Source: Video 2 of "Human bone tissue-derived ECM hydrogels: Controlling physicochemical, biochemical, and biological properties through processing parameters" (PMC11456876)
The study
The authors make hydrogels from demineralized, decellularized human trabecular bone ground to three powder sizes (45-250, 250-1000 and 1000-2000 µm) and digested with pepsin for 3, 5 or 7 days. They test the gels' physical properties, protein content and effects on human bone marrow stromal cells (HBMSCs).

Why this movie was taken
To compare cells on gel with cells on tissue culture plastic. A 100 µl drop of pre-gel solution was set in the centre of a well of a 12-well plate, and HBMSCs were seeded at 10,000 per well. Single greyscale transmitted-light view, no fluorescent marker. The textured area on the left is probably gel and the smooth area on the right plastic, but neither is labelled. The gel is a 7-day digest; which powder size is not stated (file order suggests 250-1000 µm). The methods give one image every 6 min for 24 h at 37 °C; no clock or scale bar is visible.

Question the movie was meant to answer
How do the cells behave over time on the hydrogel, on the plastic and near the boundary between them?

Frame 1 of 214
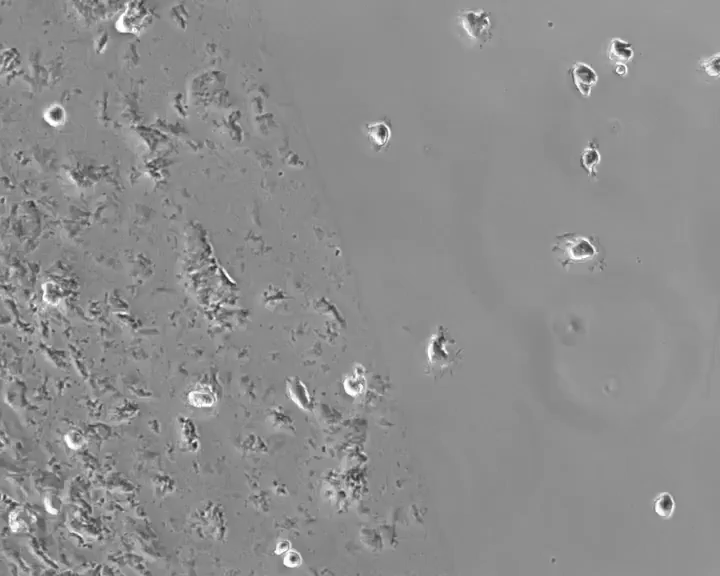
Human bone marrow stromal cells, the adherent progenitors that can form bone, are settling onto two surfaces: a hydrogel of pepsin-digested bone matrix and bare culture plastic. The gel is probably mostly a reassembled collagen I network, and the coarse clumps in it are probably aggregated or incompletely digested matrix. Its curved, thinning margin would be the edge of the drop. Stromal cells normally attach through integrins, which bind collagen directly or serum proteins adsorbed to plastic. Actin polymerisation then pushes out filopodia and lamellipodia, and myosin pulls against the adhesions, so the cell flattens, polarises and crawls. A fibrous gel can also yield, be remodelled or let cells in. The experiment asks how these differences alter spreading and migration, and whether cells cross the boundary.

The cells are at an early stage of attachment. On plastic, roughly nine remain compact and bright-edged, but several already extend a fringe of short, spiky protrusions, while one stays smooth and rounded, so spreading has begun unevenly. On the gel, the clearest cells are round and strongly refractile, which suggests little spreading so far, although matrix clumps could hide thin protrusions and make some cells hard to tell from debris. No cell is yet elongated on the plastic, and migration cannot be judged from one frame.

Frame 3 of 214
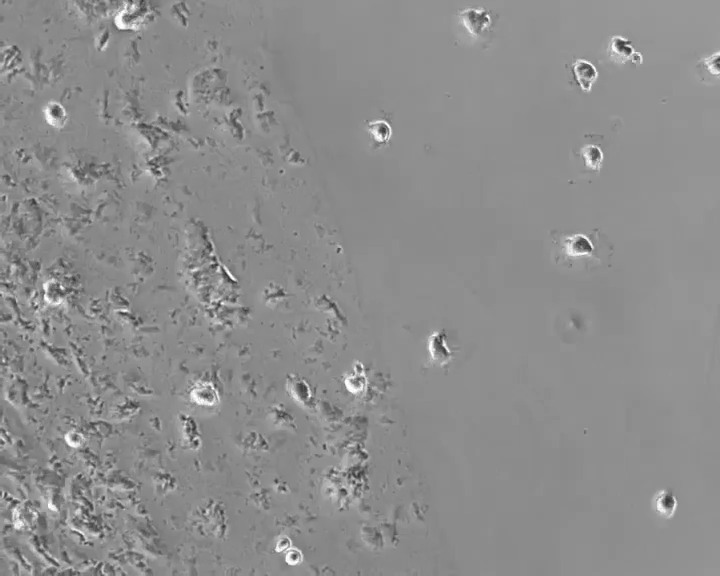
The stromal cells on plastic are probably starting to spread by pushing very thin sheets of cytoplasm outward. The two neighbouring cells with spiky fringes show this best: their fringes have broken up into scattered dark points, and around the upper cell these now lie farther from the body than the old protrusion tips did. A thin, actin-driven lamella would give almost no contrast between body and rim, and the points could be small ruffles or protrusions at its edge. Retraction that left membrane fragments behind could look similar, but it would not readily put points beyond the earlier fringe. A change of focus could also weaken the fringe.

The cell bodies stay thick and compact and barely move, so the cells are not yet migrating. The small sphere beside one cell swings around its margin, so it is probably a loosely attached bleb, fragment or small cell.

On the gel, most clear cells remain round, with slight shape changes. The exception is an elongated cell next to the tapered one near the boundary: it widens and its bright rim weakens by about a quarter, so spreading may be starting on the matrix as well.

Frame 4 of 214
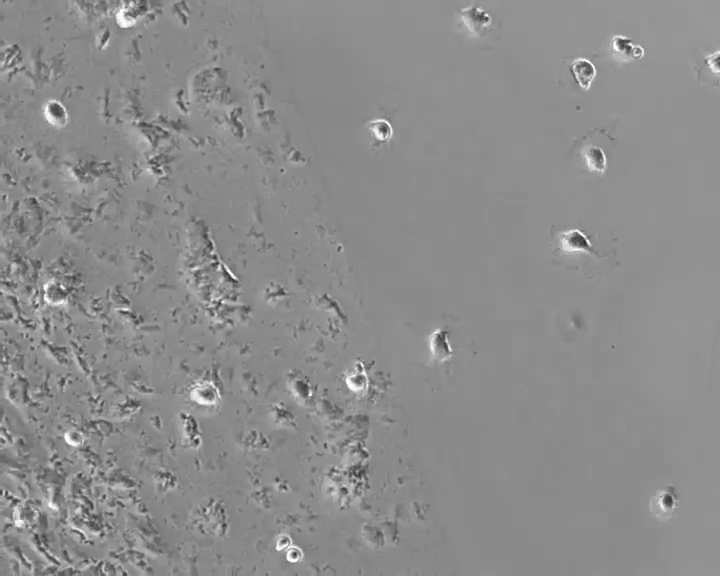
The stromal cells on plastic are still spreading, and some are starting to lose their radial symmetry. The lower of the two neighbouring cells has drawn its body into a point, with a thin process running out into the surrounding zone of points. Myosin is probably pulling the body along a line of stronger adhesion. The cell above it now has a curved, ruffled edge on one side, well away from its body, while the points on the opposite side have faded. This connected arc favours a very thin lamella over fragments left by retraction. Near the gel, another cell on plastic shows edge points farther out on at least two sides, and the isolated cell farthest from the others has gained a faint surrounding rim, so it too may be starting to spread.

The bodies shift only slightly, so this is early polarisation rather than migration. On the gel, one round cell has become more oval, and the elongated cell beside the tapered one keeps losing its bright rim and gains a granular fringe, so it is probably spreading at the same time as the cells on plastic.

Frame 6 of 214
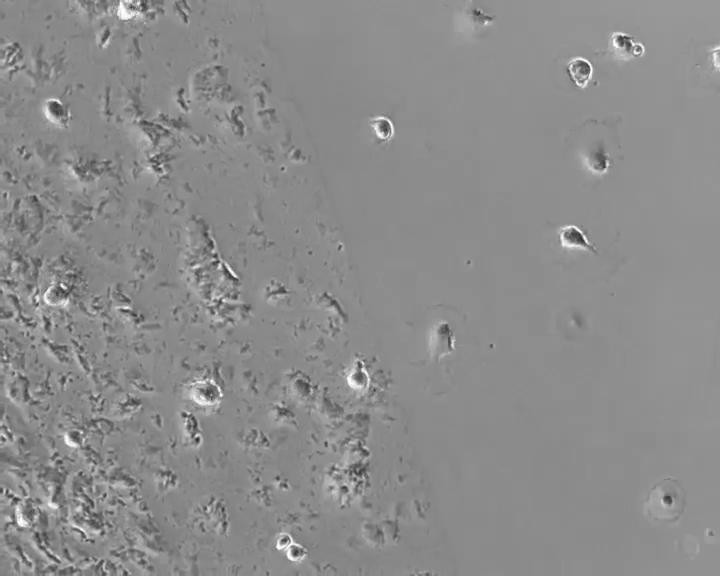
Several stromal cells on plastic are flattening quickly, feeding their thick bodies into broad, thin lamellae. The isolated cell farthest from the others shows it best: its faint rim has become a nearly complete disc around a small central body, confirming that it is spreading, and evenly in all directions. The cell near the gel gains a smooth curved edge on one side and fainter margins elsewhere. The upper of the two neighbours pushes its arc farther out. As these lamellae grow, the bodies lose their bright halos, as expected when cells thin. Branched actin growth probably drives the edges, with new integrin adhesions holding them down.

Spreading is still uneven. The lower neighbour stays thick and tapered around its process, and a few other cells on plastic remain compact.

On the gel, the elongated cell beside the tapered one has lost its bright rim and become a granular patch with a dotted edge, so matrix supports flattening as early as plastic does. The oval cell and one of a touching pair have become slightly angular, perhaps with first short protrusions. No smooth disc is visible, but a thin lamella could be hidden by the textured matrix.

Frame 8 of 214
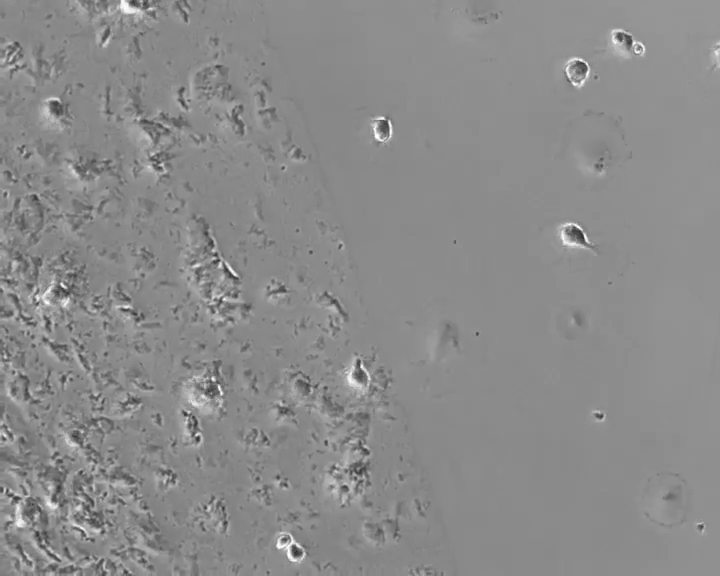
More stromal cells on the gel are flattening, so the matrix supports early spreading for several of them and not just the first. The large round cell well inside the gel loses its sharp, bright outline and becomes a broader, granular patch. Two smaller cells on the gel also lose much of their bright rims. Loss of focus is unlikely, because the touching pair and the compact cells on plastic stay sharply refractile. The new cell edges are hard to trace among the matrix clumps, so how far these cells have spread is uncertain. They may also be starting to sink into the fibres.

On plastic, the cells that began first are now very flat. The isolated cell's disc has widened and its dark centre has faded, while the cell near the gel and the upper neighbour have lost almost all their thick bodies. The lower neighbour and three other cells remain compact, probably because they attached later or are forming adhesions more slowly. No cell has yet travelled toward the boundary.

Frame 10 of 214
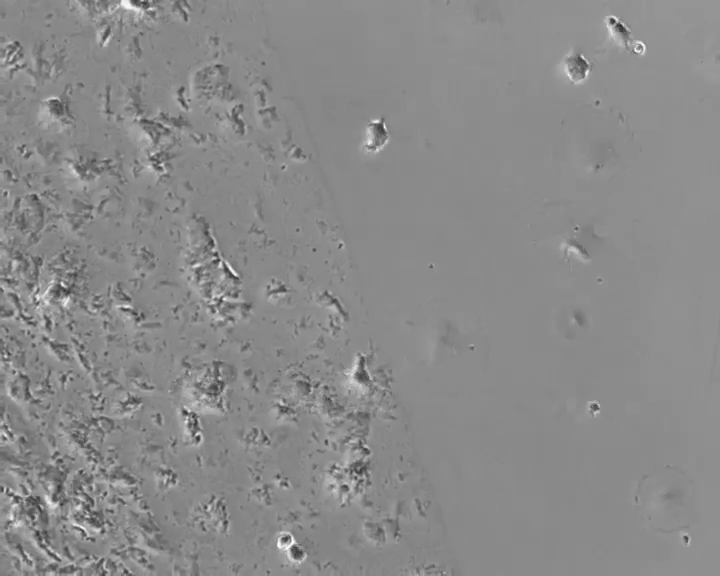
The stromal cells on plastic that had stayed compact are now spreading too, so their lag was a delay rather than a failure to attach. The lower neighbour changes fastest: a ruffled edge first appears on the side opposite its tapered process, then within one more frame its thick body almost vanishes into a thin sheet, leaving a small ridge. Actin-driven protrusion has probably caught up with new adhesions, letting the rounded cortex relax. Because the process disappears as the sheet spreads, the early polarity I described was probably transient.

The other three late cells are at an earlier stage. Two become angular with weaker halos, as if held at a few adhesion points, and the one beside the small sphere lengthens. The isolated cell's disc still widens, but more slowly.

On the gel, the tapered cell near the boundary and the large granular cell keep losing their bright rims, consistent with continued flattening. In the last frame one of the touching pair also begins to lose its rim, while its partner stays round. No cell crosses the boundary.

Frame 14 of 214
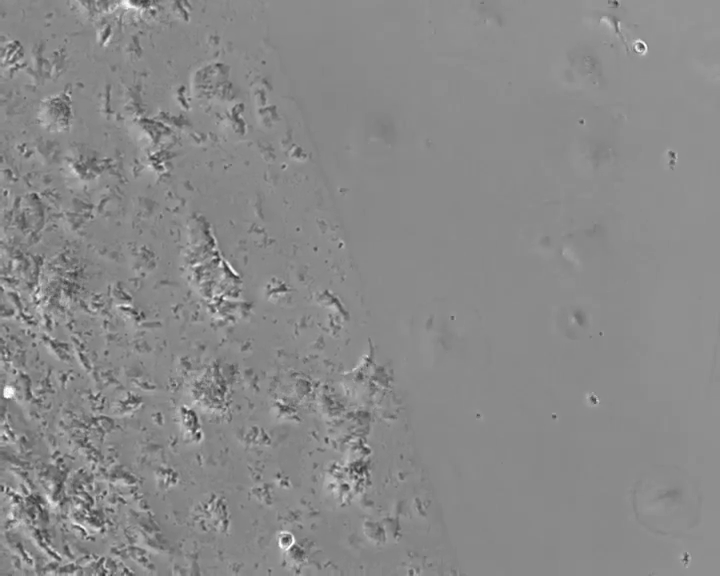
The last compact stromal cells on plastic are now flattening, so nearly all the clear cells there have spread without travelling far. The one nearest the gel loses its thick body within two frames, about 12 minutes at the stated interval. The cell near the small sphere's neighbour thins slightly later. Each leaves a faint shadow in place, which favours spreading over detachment. This abrupt collapse probably occurs once new adhesions and actin-driven protrusion overcome tension in the rounded cortex. The cell beside the sphere instead becomes slender, with a thin process, and draws away while the sphere stays behind, confirming that they are separable.

On the gel, the large granular cell and two others lose their remaining bright ridges, and the tapered boundary cell becomes a low, angular form with a fine process. One of the touching pair flattens, while its partner stays round, so these neighbours differ in timing despite sharing local matrix. A bright round body enters at the gel's far side, probably a loosely attached cell. No cell crosses the boundary.

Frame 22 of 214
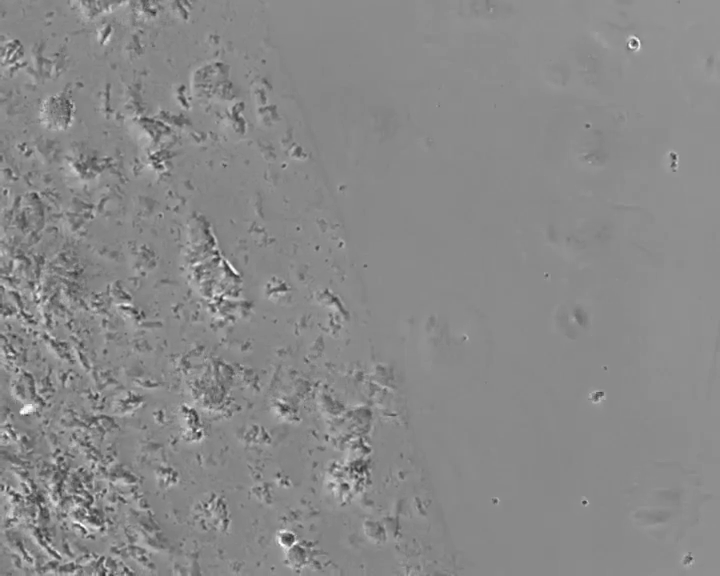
The stromal cells on plastic are finishing their first spreading, and the isolated cell may be starting to lose its radial form. Over about 48 minutes at the stated interval, its central ridge breaks into several roughly parallel streaks, then its round rim gives way to a faint, irregular outline. Contractile actin bundles could be drawing the sheet into an axis, but surface folds or simple thinning would look similar. The slender cell leaves the sphere behind and flattens into a faint patch, while the lower neighbour loses its last ridge.

On the gel, the tapered boundary cell flattens within a few frames and its process fades, so its elongation was probably transient too. The large granular patch broadens irregularly, perhaps a cell spreading among matrix clumps. One of the touching pair remains round, so the delay persists there. The bright body at the gel's far side jitters and changes shape, consistent with weak attachment. No crossing is visible.

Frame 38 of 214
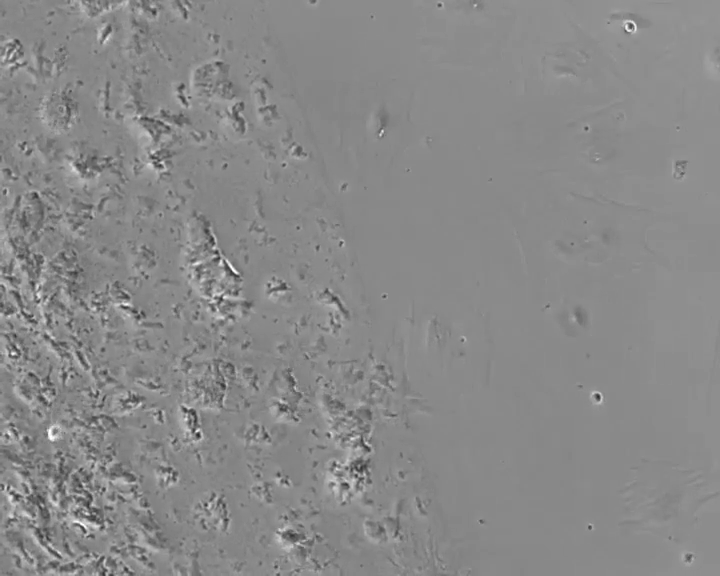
The stromal cells are moving from simple spreading to building tension and direction, most visibly on plastic. Fine, straight lines now run along or beside several flat cells. The cell beside the middle of the gel edge gains long lines roughly parallel to the boundary, and the isolated cell's central streaks give way to many short ones across its outer sheet. Actomyosin bundles pulling between adhesions would explain this better than thinning alone, but membrane folds or cell edges could look similar without an actin label. The isolated cell's streaks fan out, so it has no clear single axis yet.

At the boundary, fine spikes reach from the lower gel margin onto plastic, probably processes of cells straddling or probing the edge. No cell body clearly crosses.

On the gel, the last round member of the touching pair flattens early in the interval, so its lag was a delay too. A round granular cell deeper in also loses its sharp rim, and the large granular patch gains straight edges, consistent with anchorage to matrix. The bright body drifts slowly without spreading, so it remains weakly attached.

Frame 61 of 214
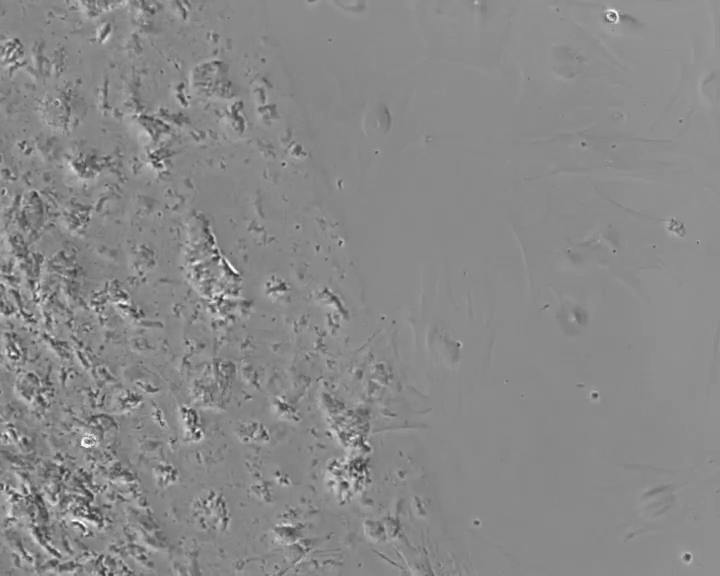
The stromal cells are turning evenly spread sheets into contractile, polarised cells. Over about 2.3 hours at the stated interval, the isolated cell gathers its fan of streaks toward a compact, thicker oval, leaving only a few fine lines at its outskirts. Actomyosin tension is probably pulling the sheet into a body with selected anchored edges, though partial retraction is also possible. Similar smooth ovals, probably nuclear regions, become clearer in other cells on plastic. Some of the fine lines there run parallel to the gel edge and others roughly across it, so the boundary does not impose one axis on all the cells.

At the lower gel margin, processes become longer and more distinct over the plastic, but no body clearly crosses.

On the gel, the large granular patch loses relief. Fine lines appear nearby as a small adjacent clump tilts and stretches, consistent with cell traction on the matrix, although a cell changing shape could look similar. The bright body drifts and changes shape without spreading, so firm attachment still looks unlikely.

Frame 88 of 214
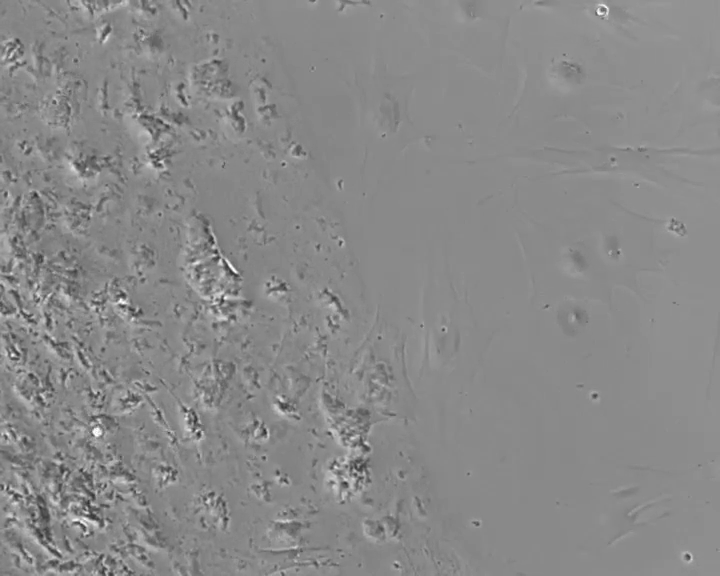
The stromal cells are committing to longer axes, but some are still rebuilding them. On plastic, one cell replaces scattered faint lines with a long spindle of parallel streaks, probably actomyosin bundles tensioned between distant adhesions. The two cells closest to the gel also gain lines along the margin. The isolated cell shows how reversible this is: its compact oval breaks into streaks, then slanting, curved ridges, so its gathering in my last note was not stable polarisation. Elsewhere on the plastic, two nucleus-like ovals become distinct close together; with no rounding seen, overlapping cells or two nuclei in one cell seem likelier than a division. A third round mark beside them has been fixed to the plate since the first frame and is not a cell.

At the lower margin, the separate processes over plastic shorten as a smooth, concave edge takes their place just outside the gel. A long line marks another edge reaching back over the matrix, so one cell probably now straddles the boundary, held on both surfaces. Its body has not crossed.

On the gel, two clumps draw out into thin, nearly parallel strands beside the granular patch, strengthening the case for traction on matrix, although elongating cells remain possible. The bright body repeatedly changes shape and ends as a small sphere, perhaps a blebbing, unhealthy cell.

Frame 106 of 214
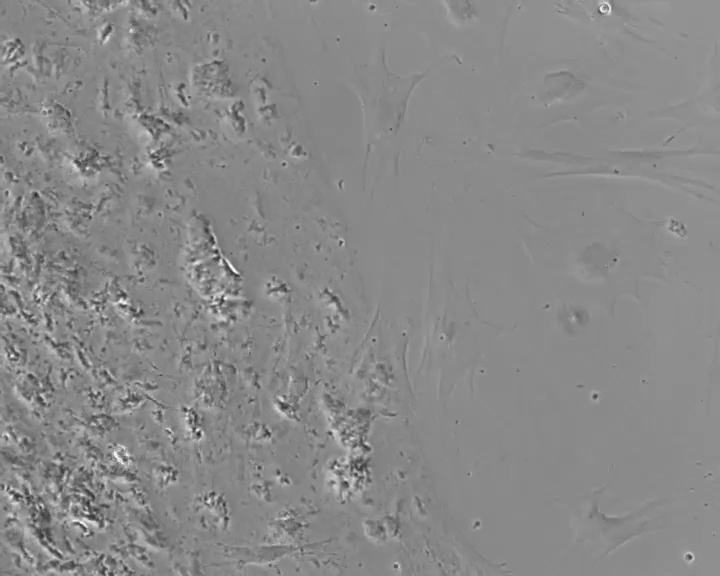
The stromal cells are drawing their thin sheets into sharply anchored, contractile shapes. On plastic, the cell near the upper gel edge goes from a faint oval to a pointed star with inward-curving sides. The isolated cell's loose ridges join into one concave edge, then an angular body with tapered corners. Such arcs form when actomyosin tension pulls membrane inward between strong adhesions. The long spindle cell keeps its axis and its edges sharpen, so its polarity is more stable. The paired nucleus-like ovals blend into one broad, faint oval, which favours shifting overlap or nuclear movement over a recent division.

On the gel, lines near the lower margin resolve into a spindle with processes at both ends, so the matrix also supports elongation. A strand beside the granular patch shortens late and a finer line swings toward the neighbouring clump, consistent with changing traction or a moving process. The bright body repeatedly bursts into lobes and drifts slightly, strengthening the blebbing interpretation. No cell clearly crosses the boundary.

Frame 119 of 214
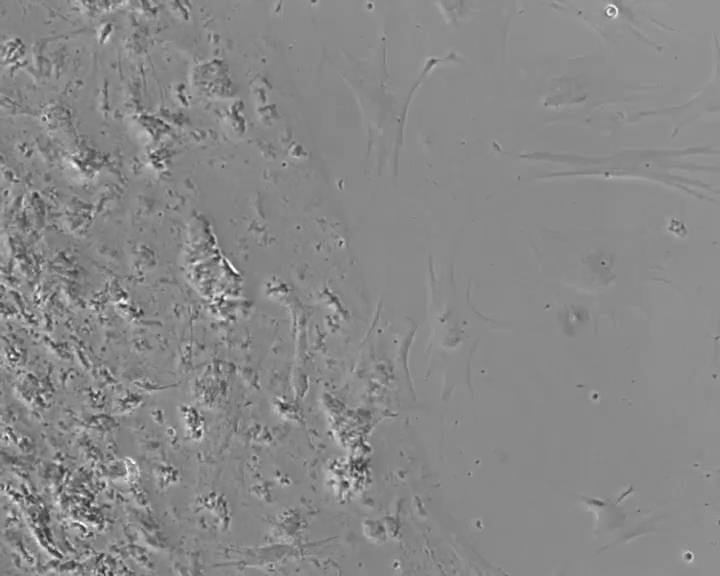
The stromal cells are holding or redistributing tension among a few anchors, and cells on the gel now do this visibly too. Within the gel, a faint streak between two clumps resolves midway through the interval into a long, narrow body, probably a spindle cell stretched along a line of matrix attachments. Deeper in, a thin strand reaching toward a clump loses that link, shortens and swings to a new angle. This looks more like a process releasing one anchor than a pulled fibre, although a recoiling fibre is possible.

On plastic, the star-shaped cell tightens one side into a thick, curved arm with a branched tip, while its opposite edge spreads faintly toward the gel. The cell beside the middle of the margin narrows around a clearer central region. The isolated cell again loses its concave edge, replacing it with short, ruffled prongs, whereas the long spindle keeps its axis. The blebbing body stays active. No cell clearly crosses.

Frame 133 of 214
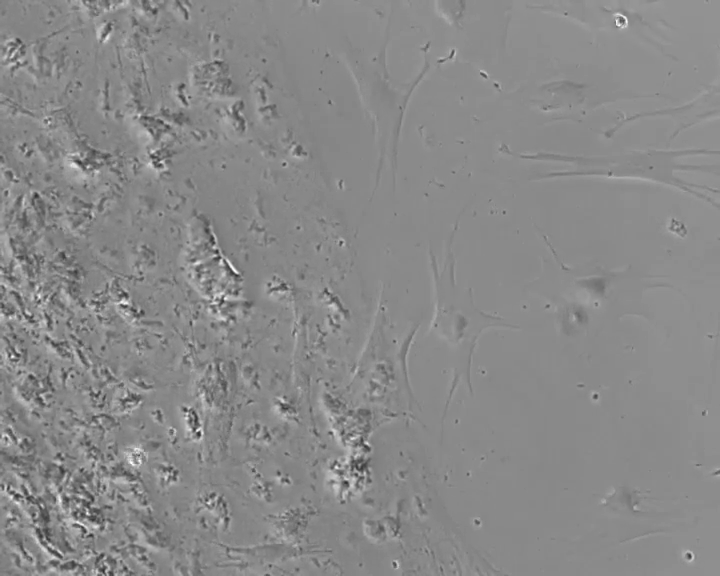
The stromal cells are converting broad sheets into tapered, contractile bodies, probably by concentrating actomyosin pull on fewer anchors. On plastic, the cell beside the middle of the margin now has a distinct nucleus-like oval and concave edges between long processes. The star-shaped cell becomes a narrow Y as its branched arm shortens. The arm's tip first draws out into a beaded thread, which then breaks into a row of dark specks, so these are most likely membrane left by retraction rather than drifting debris. The cell whose two ovals had merged shifts toward the fixed round mark on the plate, then changes abruptly as its single faint oval condenses into a dark, angular body. The isolated cell again loses its prongs, while the long spindle keeps its axis.

On the gel, the deeper strand first re-extends toward the granular patch, then fades, which favours a probing process over a recoiling fibre. A broad tongue with a wavy edge then grows from that patch, most likely a cell protruding over the matrix. The spindle between two clumps thins. The bright body keeps blebbing, and no cell clearly crosses the boundary.

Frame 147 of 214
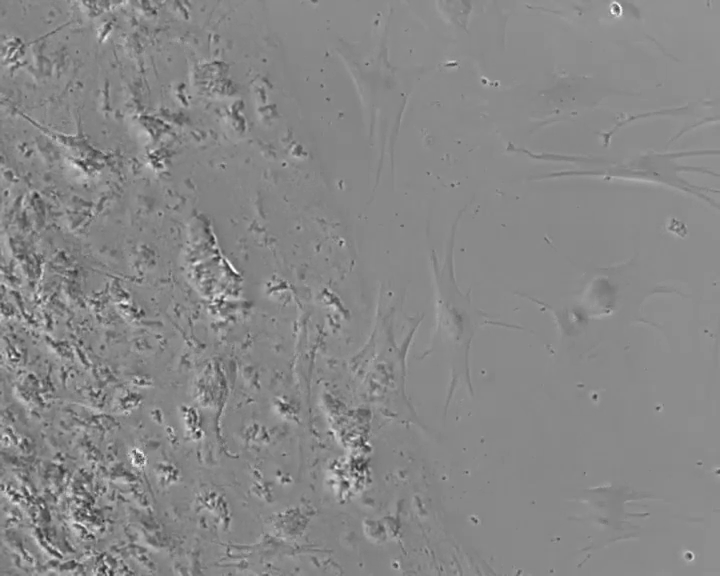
The stromal cells on the gel are consolidating sheets into defined processes, and one has moved its body. The broad tongue from the granular patch gives way within a few frames to one thick, curved process along its former edge, which then lengthens and ends in a hook. Actin probably drives its growth while the surrounding sheet thins or retracts; its flexible, advancing shape argues against a pulled fibre. Farther up the gel, the flat granular cell beside a clump withdraws from its old site and gathers on the clump as an angular body with a long, straight process. It has shifted by roughly its own width, so the matrix allows traction and short-range migration.

At the margin, the straddling cell sharpens into several prongs with concave edges, and its neighbour on plastic narrows to a spindle. The Y-shaped cell loses its branched arm quickly, then fades, so that anchor probably released.

The cell near the fixed round mark swells from a dark, angular body into a smooth, thick oval while its outer processes persist. Its nuclear region may be bulging as tension shifts; early mitotic rounding is possible but unproven. The isolated cell regrows prongs, then broadens. The bright body keeps blebbing, and no cell clearly crosses the boundary.

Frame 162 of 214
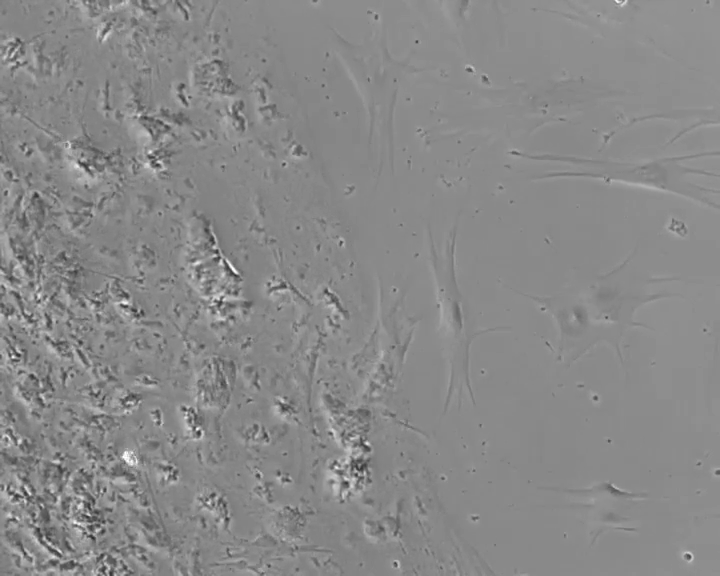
The stromal cells keep exchanging anchors rather than settling into fixed shapes. The thick bulge of the cell near the fixed round mark flattens within about half an hour at the stated interval, and a thin, multi-pronged sheet with concave edges then becomes clear, with one faint nucleus-like region. The cell never detaches or divides, so the mitotic rounding I raised is unlikely; a passing contraction fits better. The isolated cell gathers its broad area into parallel ridges, then into a tapered, peaked edge, probably as actomyosin draws the sheet between a few adhesions. The spindle beside the middle of the margin narrows around its nucleus-like oval, and a faint sheet with a ruffled front appears on the upper plastic, reaching toward the gel.

On the gel, the process from the granular patch loses its hook, shortens and fades, so its advance was exploratory. Late in the interval, the angular cell's long process thins and its body loses definition, suggesting released tension. At the margin, the straddling cell's edge over the matrix thickens and shortens, as if it were pulling in its gel side. The bright body keeps blebbing, and no cell body clearly crosses the boundary.

